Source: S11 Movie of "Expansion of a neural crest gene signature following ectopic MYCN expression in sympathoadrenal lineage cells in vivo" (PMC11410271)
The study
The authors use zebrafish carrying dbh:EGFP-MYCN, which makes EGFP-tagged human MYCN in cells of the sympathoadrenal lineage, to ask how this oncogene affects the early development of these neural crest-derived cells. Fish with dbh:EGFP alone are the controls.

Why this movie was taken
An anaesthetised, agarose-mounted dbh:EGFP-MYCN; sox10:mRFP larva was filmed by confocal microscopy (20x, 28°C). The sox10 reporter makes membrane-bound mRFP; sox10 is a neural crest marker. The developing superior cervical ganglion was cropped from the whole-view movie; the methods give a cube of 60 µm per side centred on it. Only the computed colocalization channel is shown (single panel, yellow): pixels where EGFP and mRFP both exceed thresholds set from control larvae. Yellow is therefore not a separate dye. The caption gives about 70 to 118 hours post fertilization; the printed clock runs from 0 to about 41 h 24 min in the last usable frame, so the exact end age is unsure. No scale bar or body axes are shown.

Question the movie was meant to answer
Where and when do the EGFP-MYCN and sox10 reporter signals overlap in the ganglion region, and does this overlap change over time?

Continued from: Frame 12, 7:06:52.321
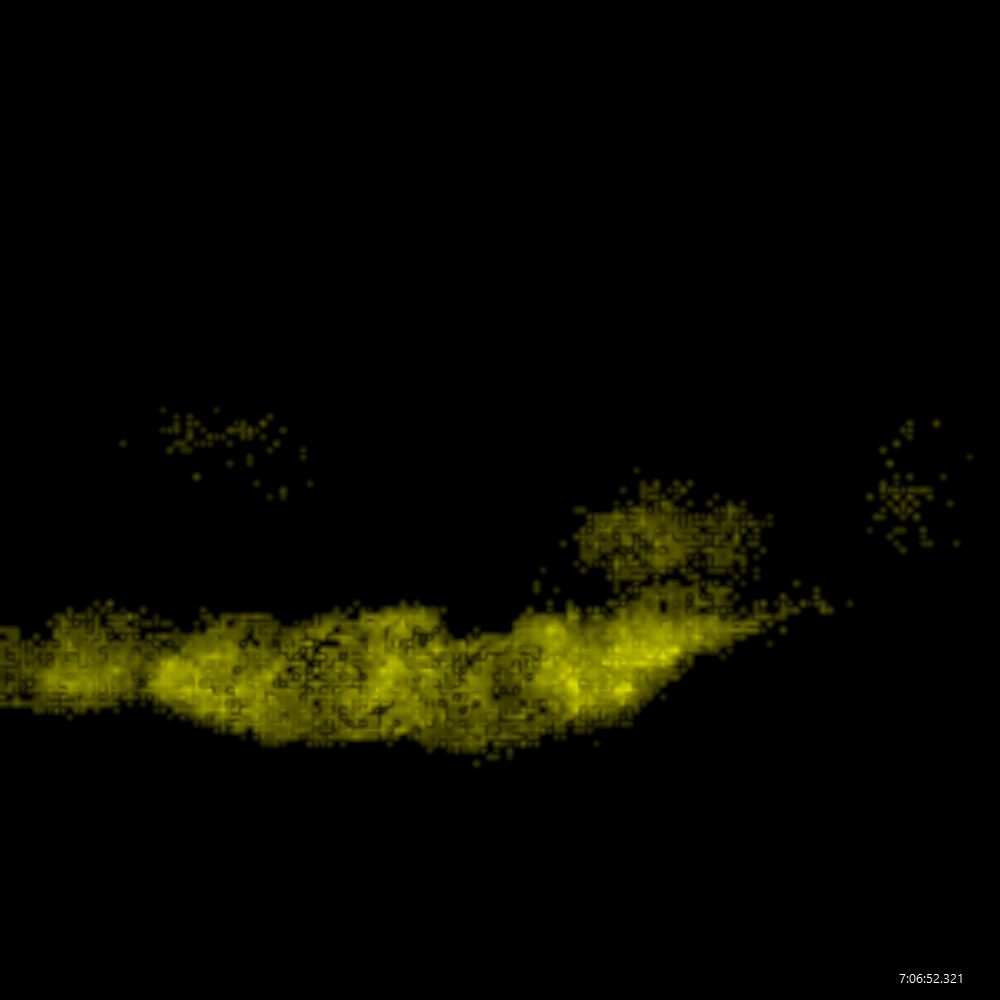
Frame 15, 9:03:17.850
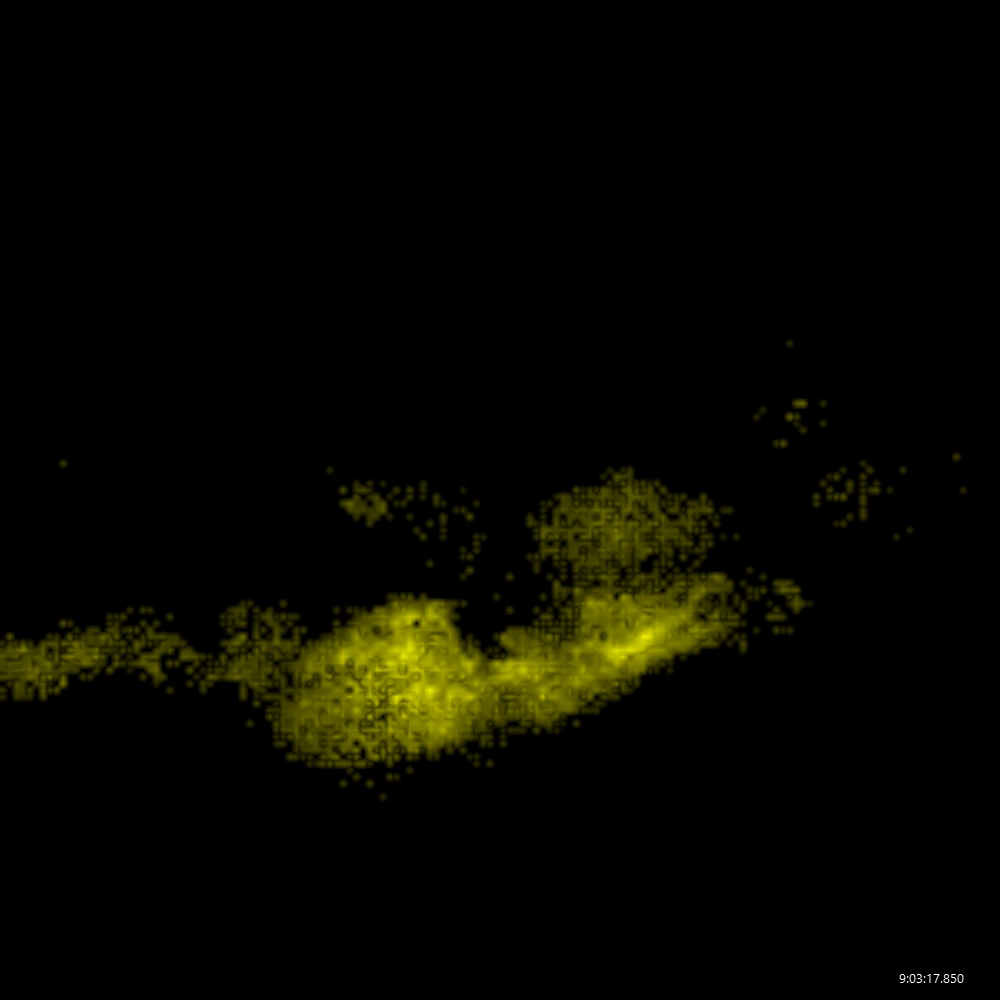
The ganglion's larger group of overlapping cells becomes shorter and rounder over about two hours. By 7:45 its far end has lost its strong overlap, and by 9:03 that end and the bridge beyond it are mostly speckle, while strong overlap concentrates beside the notch. The waist dips at 7:45 but is refilled by 8:24, so the join persists. This larva's EGFP channel shows the same group rounding up, so cells are moving, not just crossing the overlap threshold. If the crop spans 60 µm, the group is probably only a few cell diameters long, so even one cell shifting could reshape it.

The cells may be packing together, as crest-derived cells do through cadherin adhesion when ganglia condense elsewhere. Tilt of the tissue is an unlikely cause: two upright mRFP-labelled strands flanking the ganglion, probably nerve-associated, stay about 42 µm apart throughout. The faint cells across the notch move toward the ganglion, mainly after 8:24, while those beyond the tapering tip shift the opposite way, so movements are local. The smaller group slims to a streak, which suits aligned cells. Cells changing depth inside the ganglion remain possible, but losing overlap at one end while retaining it elsewhere still argues against a ganglion-wide sox10 reporter decline.

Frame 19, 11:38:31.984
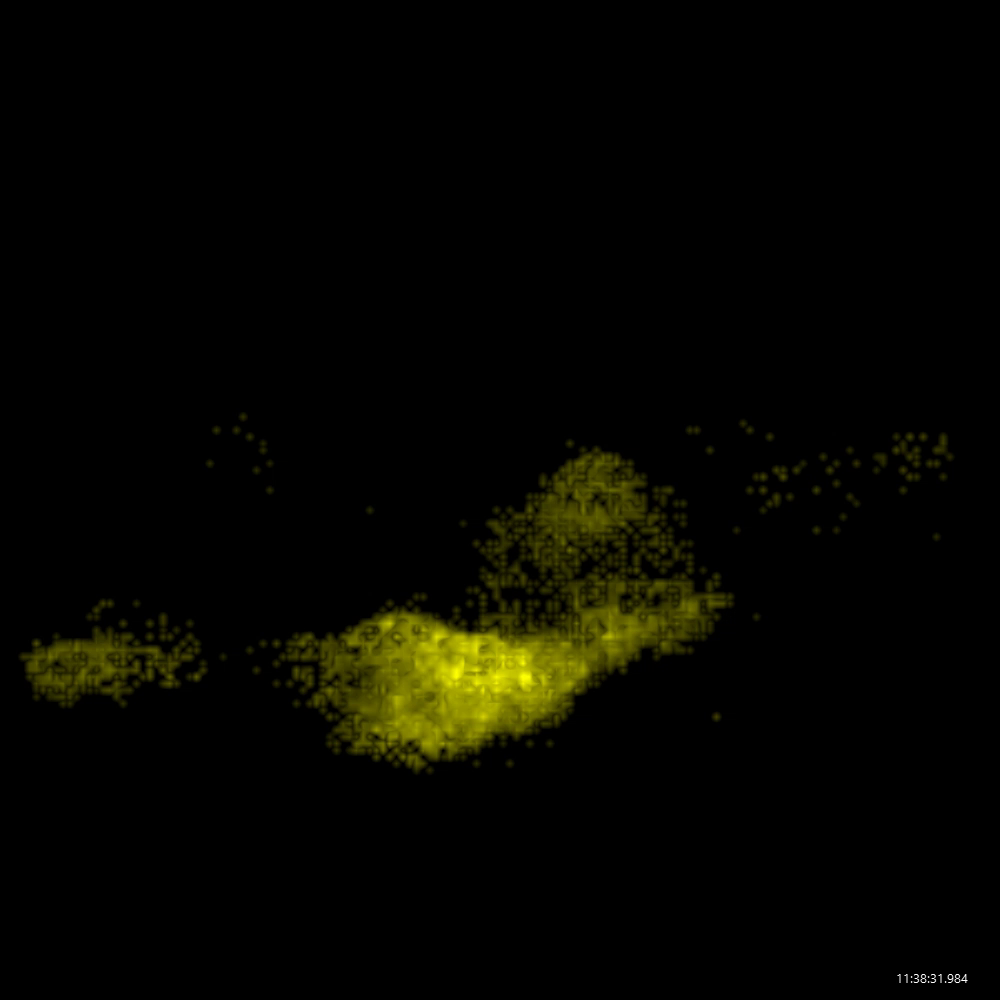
The ganglion's overlapping cells now look like one tapered mass rather than two groups joined at a waist. From 9:42 to 10:20 the strongest EGFP-MYCN/sox10:mRFP overlap moves from the larger group into the former waist and stays there to 11:38, while the notch shallows and the smaller group dims. This larva's EGFP channel shows its brightest cells doing the same, so cells probably settled into the join, although greater overlap in depth would look similar. Stable reporters should not be lost from the smaller group this quickly, so the dimming more likely reflects changed position or depth.

Beside the ganglion, the small faint group approaches its larger neighbour, and the two merge into one weak mound against the smaller group. This fits crest-derived cells gathering together, but adhesion is not shown. The bridge to the neighbouring group at the far end breaks into a clear gap, in EGFP as well as in overlap, so cells have parted there rather than merely fallen below threshold. The overlapping body shortens from about 30 to 24 µm (if the crop spans 60 µm), while mRFP-labelled nerve strands around it change their spacing by less than 2 µm. Tissue tilt therefore does not explain the shortening; local rearrangement does.

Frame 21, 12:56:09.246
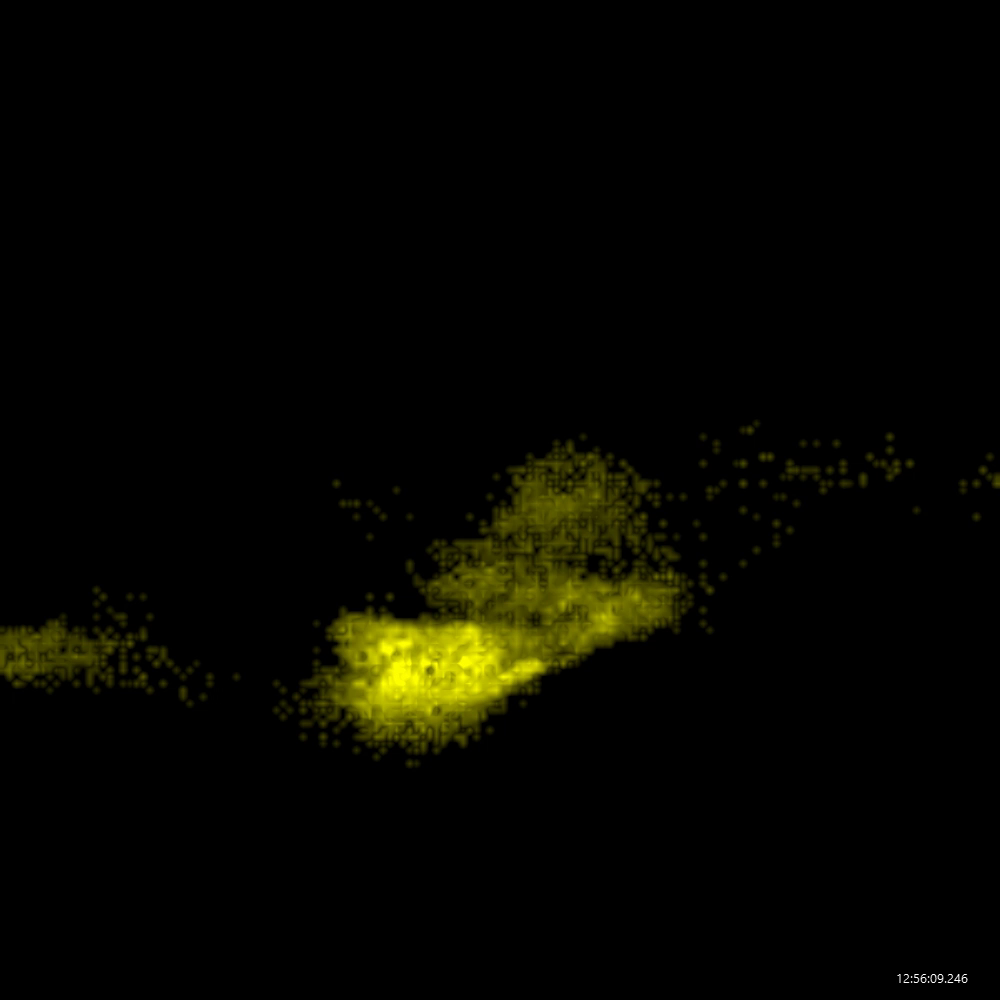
The ganglion's overlapping cells again form a strong, compact body with a weaker arm, so the single tapered mass in my last note was another passing arrangement. Strong EGFP-MYCN/sox10:mRFP overlap moves back from the former waist into the larger group and fills most of it by 12:56, while its far margin draws in. Tighter packing or greater overlap in depth would fit. Rising reporter may contribute, but brightening by 12:17 is fast for protein accumulation alone.

The faint mound fills in along the smaller group's flank until the two read as one weak sheet, and this third frame of contact strengthens the case for crest-derived cells gathering, still without showing adhesion.

A scatter of specks across the notch advances steadily toward the mound, by roughly 7 µm if the crop spans 60 µm, while the rest drifts slightly the other way. Whole-tissue drift cannot explain this, so it may be a migrating crest-derived cell, although signal this sparse cannot establish its identity.

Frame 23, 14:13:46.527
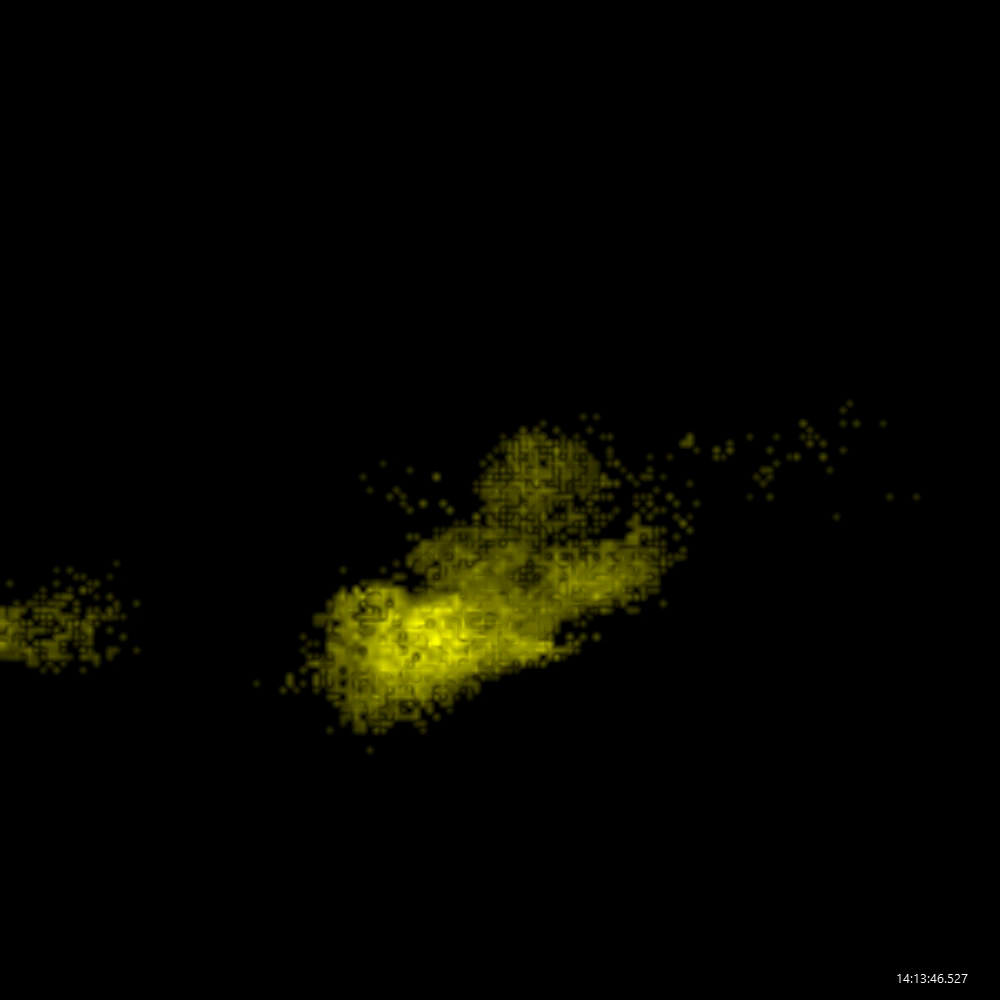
The ganglion's larger group of overlapping cells loses part of its recent brightening, first by 13:34 and then along its far margin by 14:13, while its strongest overlap shifts back toward the waist. A rise and fall this quick weakens rising reporter as the cause and favours changes in cell position or depth. EGFP-MYCN/sox10:mRFP overlap still persists in both groups and fills the waist.

The faint mound narrows to a rounded dome about 7–8 µm across if the crop spans 60 µm. That could be one rounded cell, or a few overlying ones, and its base stays joined to the weak sheet. The specks across the notch keep advancing, while the mound drifts slightly toward them, so they nearly meet. This strengthens the case for local convergence, though sparse threshold signal still cannot identify a migrating cell.

The neighbouring group at the far end thins to speckle and its gap from the ganglion widens, so not all nearby cells are gathering in.

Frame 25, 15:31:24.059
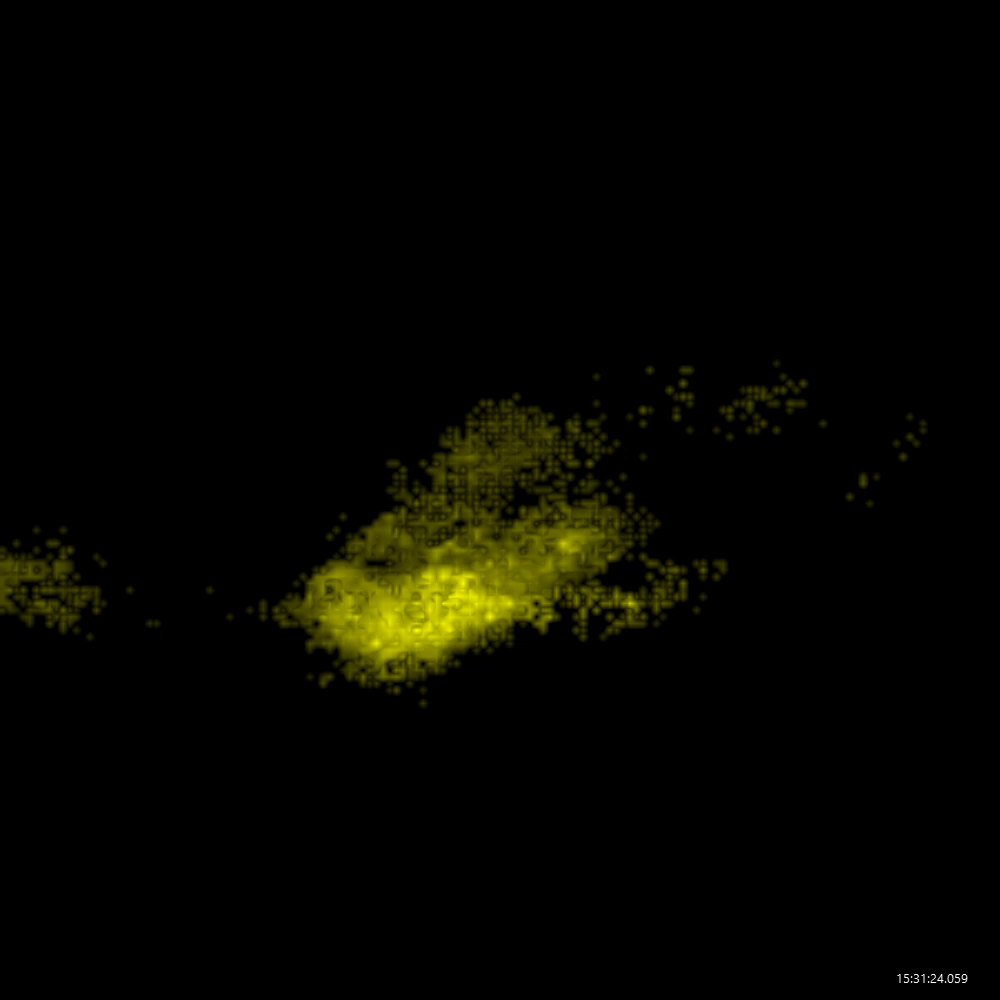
The ganglion's overlapping cells gain a second arm at the waist, beside the smaller group. It first appears by 14:52 as a thin, broken thread and by 15:31 is a thicker, speckled strip joined to the ganglion, about 10–12 µm long if the crop spans 60 µm. This larva's EGFP channel shows what it is: a bright EGFP-MYCN-labelled cell body next to the waist, drawn out into a tapering process, where there was only a short point at 14:13. A double-labelled cell, not a glial process or a lone axon, is therefore stretching out from the ganglion, or has come into view from another depth.

The specks across the notch now merge with the mound's edge while the weak sheet spreads toward the larger group, leaving only a small gap in the notch. This extends the local convergence, although the whole tissue also drifts by about 2 µm. The dome flattens by 14:52 and only partly recovers, weakening my suggestion of one rounded cell. Strong EGFP-MYCN/sox10:mRFP overlap persists in the larger group and waist after 15.5 hours, but mRFP in the ganglion is already weaker than at 12:17 while EGFP-MYCN is nearly unchanged, so a slow loss of sox10 reporter may have begun.

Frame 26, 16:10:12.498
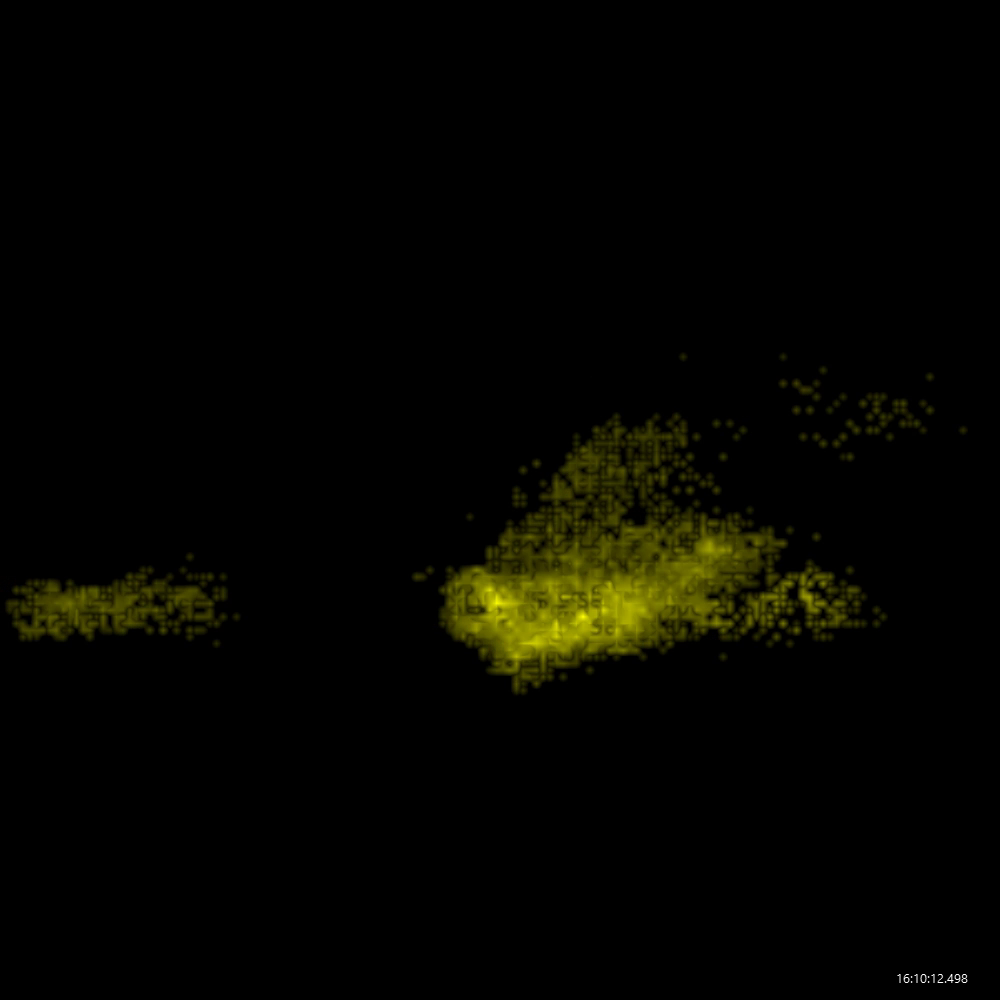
The ganglion's cells are carried together along the ganglion's long axis, by about 8 µm in 39 minutes if the crop spans 60 µm. The neighbouring group and the scattered specks beyond the mound move similarly, so the larva or its tissue shifted, as it did near seven hours, and this is not collective migration.

The second arm travels with the ganglion and its base fills in, while its length hardly changes. Within it, the bright EGFP-MYCN-labelled cell body, seen in this larva's EGFP channel, moves to the outer end: its distance from the ganglion's brightest cell grows from about 6 to 12 µm. The cell has probably slid along its own process, which is how many neurons and crest cells move elsewhere. The last gap in the notch also fills, so the weak sheet now runs unbroken from mound to larger group. Convergence is one explanation, but the mound dims, and a change in depth could do both.

The strong EGFP-MYCN/sox10:mRFP overlap at the waist fades and spreads more evenly, with a bright patch returning near the larger group's far end. Redistribution this quick again suggests altered position or depth; overlap persists past 16 hours.

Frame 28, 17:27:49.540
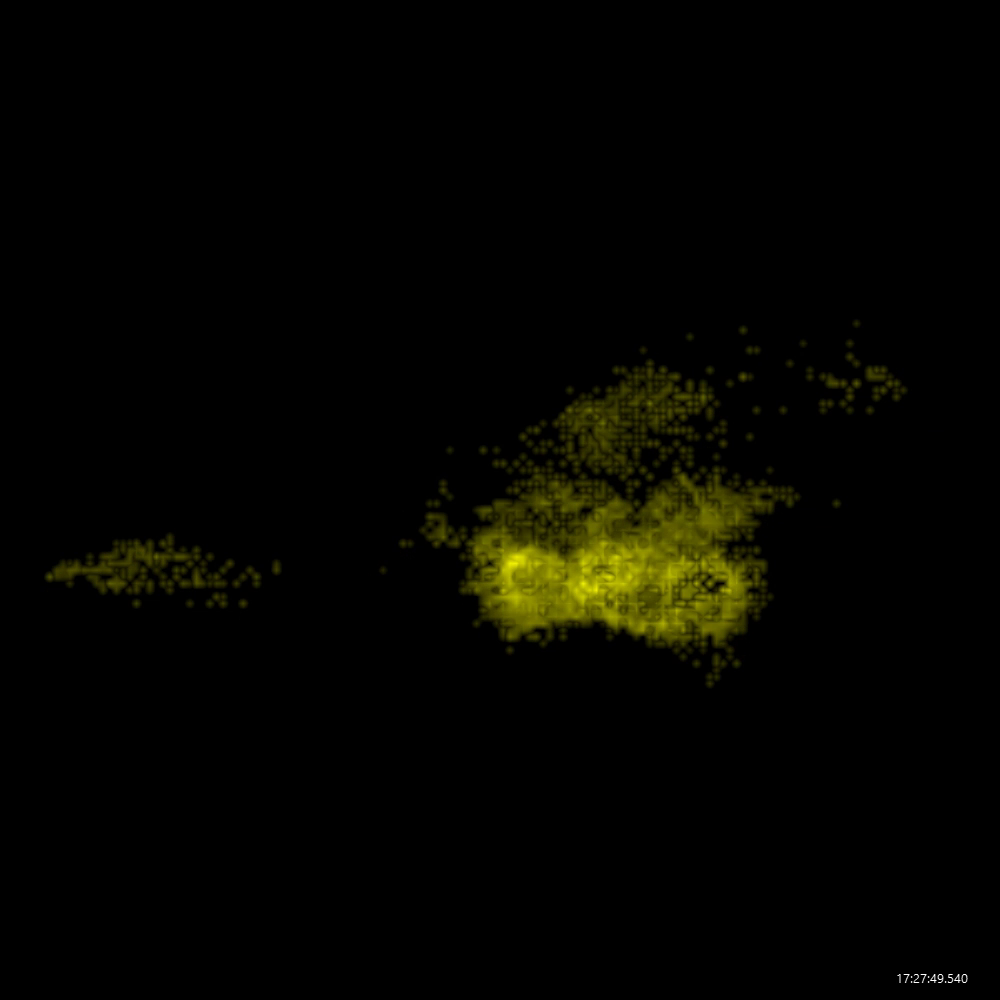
The second arm at the ganglion's waist draws in and becomes a rounded lobe of overlapping cells. Its outer end retreats about 7 µm (if the crop spans 60 µm), mostly by 16:49, while the smaller group beside it keeps its reach, so uniform foreshortening is an unlikely cause. In this larva's EGFP channel the arm's bright cell body makes the same return, from about 12 to 6 µm from the ganglion's brightest cell, so the cell has pulled back and rounded up against its neighbours. Overlap first outlines a dark hollow, then fills in around it, leaving a body about 8–9 µm across. EGFP-MYCN fills the hollow, so mRFP is what falls short there, as expected for a membrane reporter around an EGFP-rich cell centre. Single cells can therefore carry both reporters here.

The weak sheet thins to specks between mound and ganglion and the notch reopens, which weakens lasting convergence. The neighbouring group also fades. Strong EGFP-MYCN/sox10:mRFP overlap persists in the ganglion, but mRFP there has drifted below its level around 12 hours while EGFP-MYCN is nearly unchanged, so a slow fall in sox10 reporter cannot be dismissed.

